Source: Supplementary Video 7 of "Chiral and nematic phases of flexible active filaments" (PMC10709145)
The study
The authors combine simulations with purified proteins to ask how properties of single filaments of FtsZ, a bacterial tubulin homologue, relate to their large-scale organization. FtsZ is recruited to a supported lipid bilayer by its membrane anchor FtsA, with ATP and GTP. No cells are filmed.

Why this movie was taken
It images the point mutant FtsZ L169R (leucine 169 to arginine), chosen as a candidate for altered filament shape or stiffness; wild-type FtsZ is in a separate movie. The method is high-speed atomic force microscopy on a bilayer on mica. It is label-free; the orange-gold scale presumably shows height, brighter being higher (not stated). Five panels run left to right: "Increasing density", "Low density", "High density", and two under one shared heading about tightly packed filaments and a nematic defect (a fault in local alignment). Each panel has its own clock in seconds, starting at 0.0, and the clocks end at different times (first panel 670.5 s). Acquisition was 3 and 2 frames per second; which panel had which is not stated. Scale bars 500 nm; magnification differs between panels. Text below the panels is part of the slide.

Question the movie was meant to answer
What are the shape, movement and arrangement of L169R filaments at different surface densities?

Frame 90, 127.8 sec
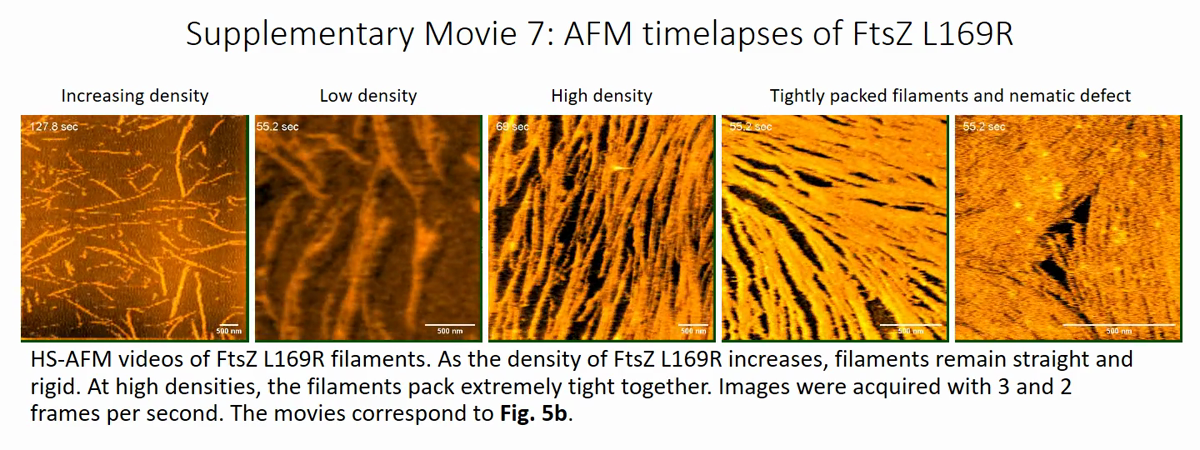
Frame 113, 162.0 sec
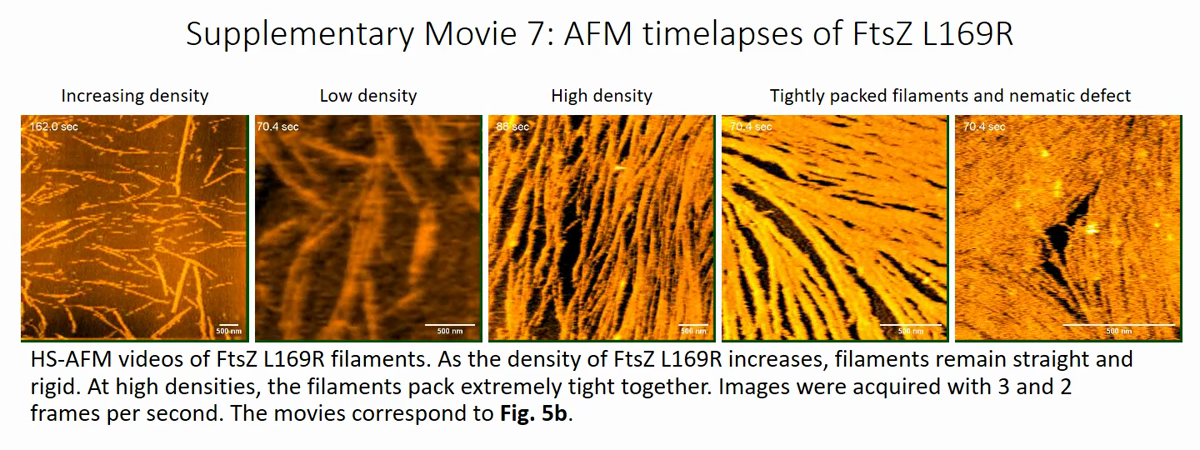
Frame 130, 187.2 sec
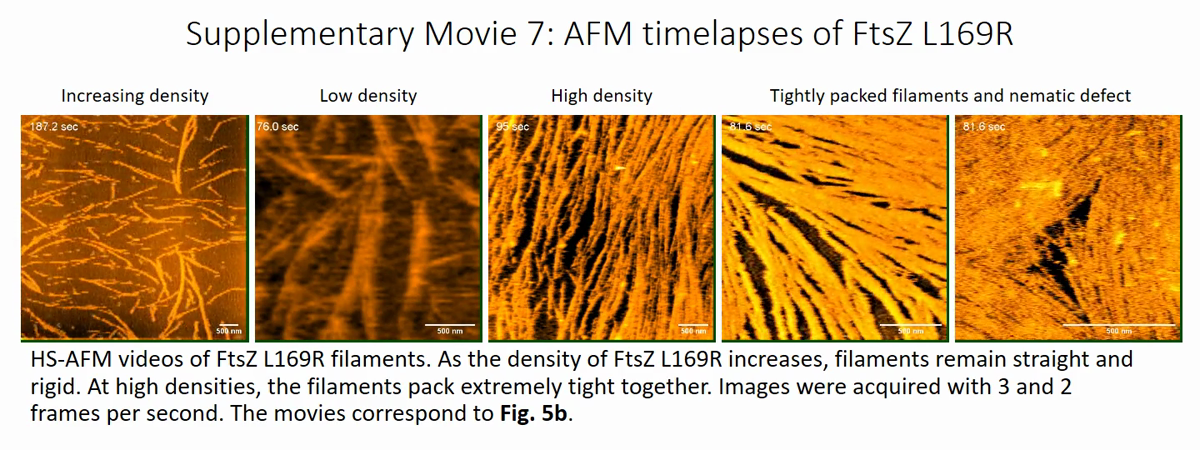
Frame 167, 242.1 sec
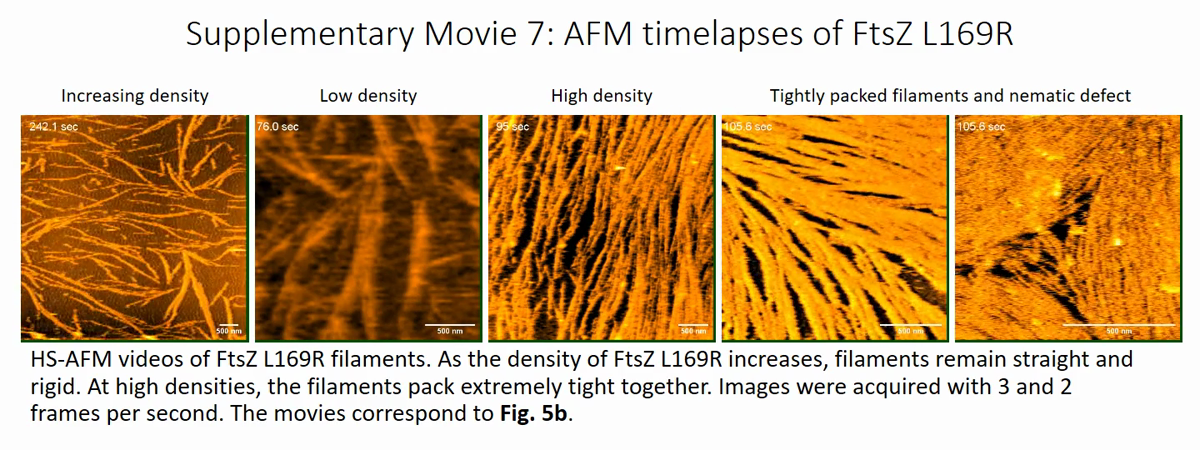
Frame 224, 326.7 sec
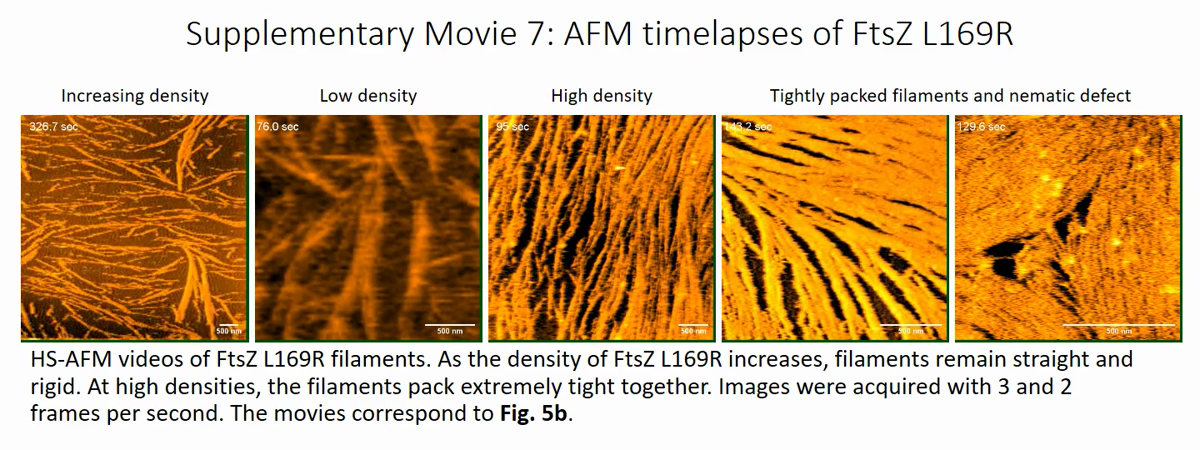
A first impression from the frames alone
Open membrane at the threefold defect breaks up, then collects again about 0.35 µm away. Seen: a compact group of holes at 90 s spreads into a three-armed set of slits by 105.6-107.2 s. It then collects into one large, sharp-edged hole on a flank by 116-118 s, while the original upper hole shrinks and the threefold filament pattern stays. The notes find little change in total open area. Inference: the void behaves like a roughly conserved vacancy that can move along the weak boundaries between orientation groups and separate from the topological core. Standard pictures of a −1/2 defect place low order or low density at the core itself.

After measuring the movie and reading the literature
Bare gap reopens beside, not at, a defect
In one dense sheet of a mutant bacterial filament, the bare patch at a threefold alignment fault shrank while a larger patch tore open about 0.3 micrometres to one side, leaving a fault charge near the old place; the tear may have been set off by the microscope tip.

This rests on one defect and one event. The tests that would settle its cause, lower tip force, reversed slow scan and more L169R defects, cannot be run on this film.

FtsZ L169R forms stiff filaments that pack almost without gaps. Three domains meet at a threefold point, with bare membrane mainly there and along the seams. The first reader saw this bare area break up and gather to one side, and proposed a conserved vacancy leaving the core.

The redistribution is real. Before 94 s nearly all open area is in an upper and a lower hole at the core; by 115-129 s more than half is in a hole on the left seam, without drift. Winding is -1/2 on 44 of 45 large circles. After the opening, the old-core loop holds -1/2 and the new-hole loop nets zero in 12 of 12 resamples at three smoothings. The loop centres are 0.31 µm apart.

Several results weaken this. In the last window a -1/2 and +1/2 pair appears at the new hole, so a local pair is not excluded. The estimated core wandered between windows and was off the main void before the event too. Early small-scale smoothing found the core charge in only about half of resamples.

Two parts of the account fail. Open area grows by 25-37% at all four settings; core loss covers about half of the flank gain, with no step-by-step exchange. Nor is it smooth collection: the large hole opens at frames 170-171. Frame 170 is split along a scan line, new state above, old below. The scan line was inside the hole's rows, about one in five by chance, and a bright streak follows. But horizontal edges are common here, slits had been opening for 13 s, and panel 4 shows sudden openings as large. Tip help is plausible, not shown; HS-AFM tips can break strong bonds.

Wild type does not give a clean contrast. The largest void lay within 5 px of the -1/2 point in 4 of 6 windows, 14 px in one and about 47 px in the first; the -1/2 point and its large void were gone by frames 126-160.

The source passages and figures read do not describe this. The nearest paper opened says -1/2 defects favour holes in bacterial colonies. What is left as new is a hole beside the charge in a protein-filament sheet, not found in searches 23-25, 28-30 and 34-36. Cause and generality are untested.

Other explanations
1) Conserved mobile vacancy (first reader): about 8%. For: core area falls as flank rises. Against: +25 to +37% total at 4 of 4 settings, r=-0.02. Clipping and the frame edge limit the test.
2) -1/2 core moved, or a defect pair formed at the hole: about 15%. For: extra -1/2 and +1/2 spots at the hole in the last window, lost -1/2 on one large circle, core wander. Against: core loop -1/2 and hole loop 0 in all late resamples.
3) Pure imaging artefact (drift, display): about 5%. Against: drift <=0.5 px; hole lasts 20 s to the end.
4) Local disassembly: may combine with the seam opening, about 15% as main cause. The paper notes rare sudden shrinkage in L169R; it would explain the area gain, not the scan-line coincidence. Untested.

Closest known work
Nearest: PMC11754464 (opened, passages): Myxococcus colonies; -1/2 defects favour holes in the monolayer, citing earlier work. Same: open area tied to -1/2. Differs: motile cells and net outflow. Left as new: a hole beside, not at, the charge in a protein-filament sheet, in one event of uncertain cause.
PMC13469578 (opened, passages): simulated cell monolayers, holes triggered at defects by spiral flows.
PMC9894751 (opened, passages): passive actin nematic with -1/2 defects on a bilayer; no moving hole in passages read.
PMC7496922 (opened, passages): HS-AFM tips break strong non-covalent bonds under gentle scanning; not FtsZ.
PMC6566678 (opened, passages): dense FtsZ on bilayer by AFM; no defect voids in passages read.
PMC7840983 (opened): word search, no match. PMC7914567: FtsZ HS-AFM, abstract only.

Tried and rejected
Conservation of void area: rejected at 4 of 4 settings. Drift: <=0.5 px. Whole core moving onto the hole: disfavoured, but a local pair there is not excluded. Wild-type contrast: withdrawn, because the largest void was about 47 px from the -1/2 point in 1 of 6 windows. Sudden opening as special to the defect: not supported; panel 4 gives new persistent blobs up to 201 px² against 144, though magnification and redraw differ. The quiet baseline SD of 14 px² was from frames before any flank hole, so it overstates the jump. A check failed on an index error and was redone in a check.

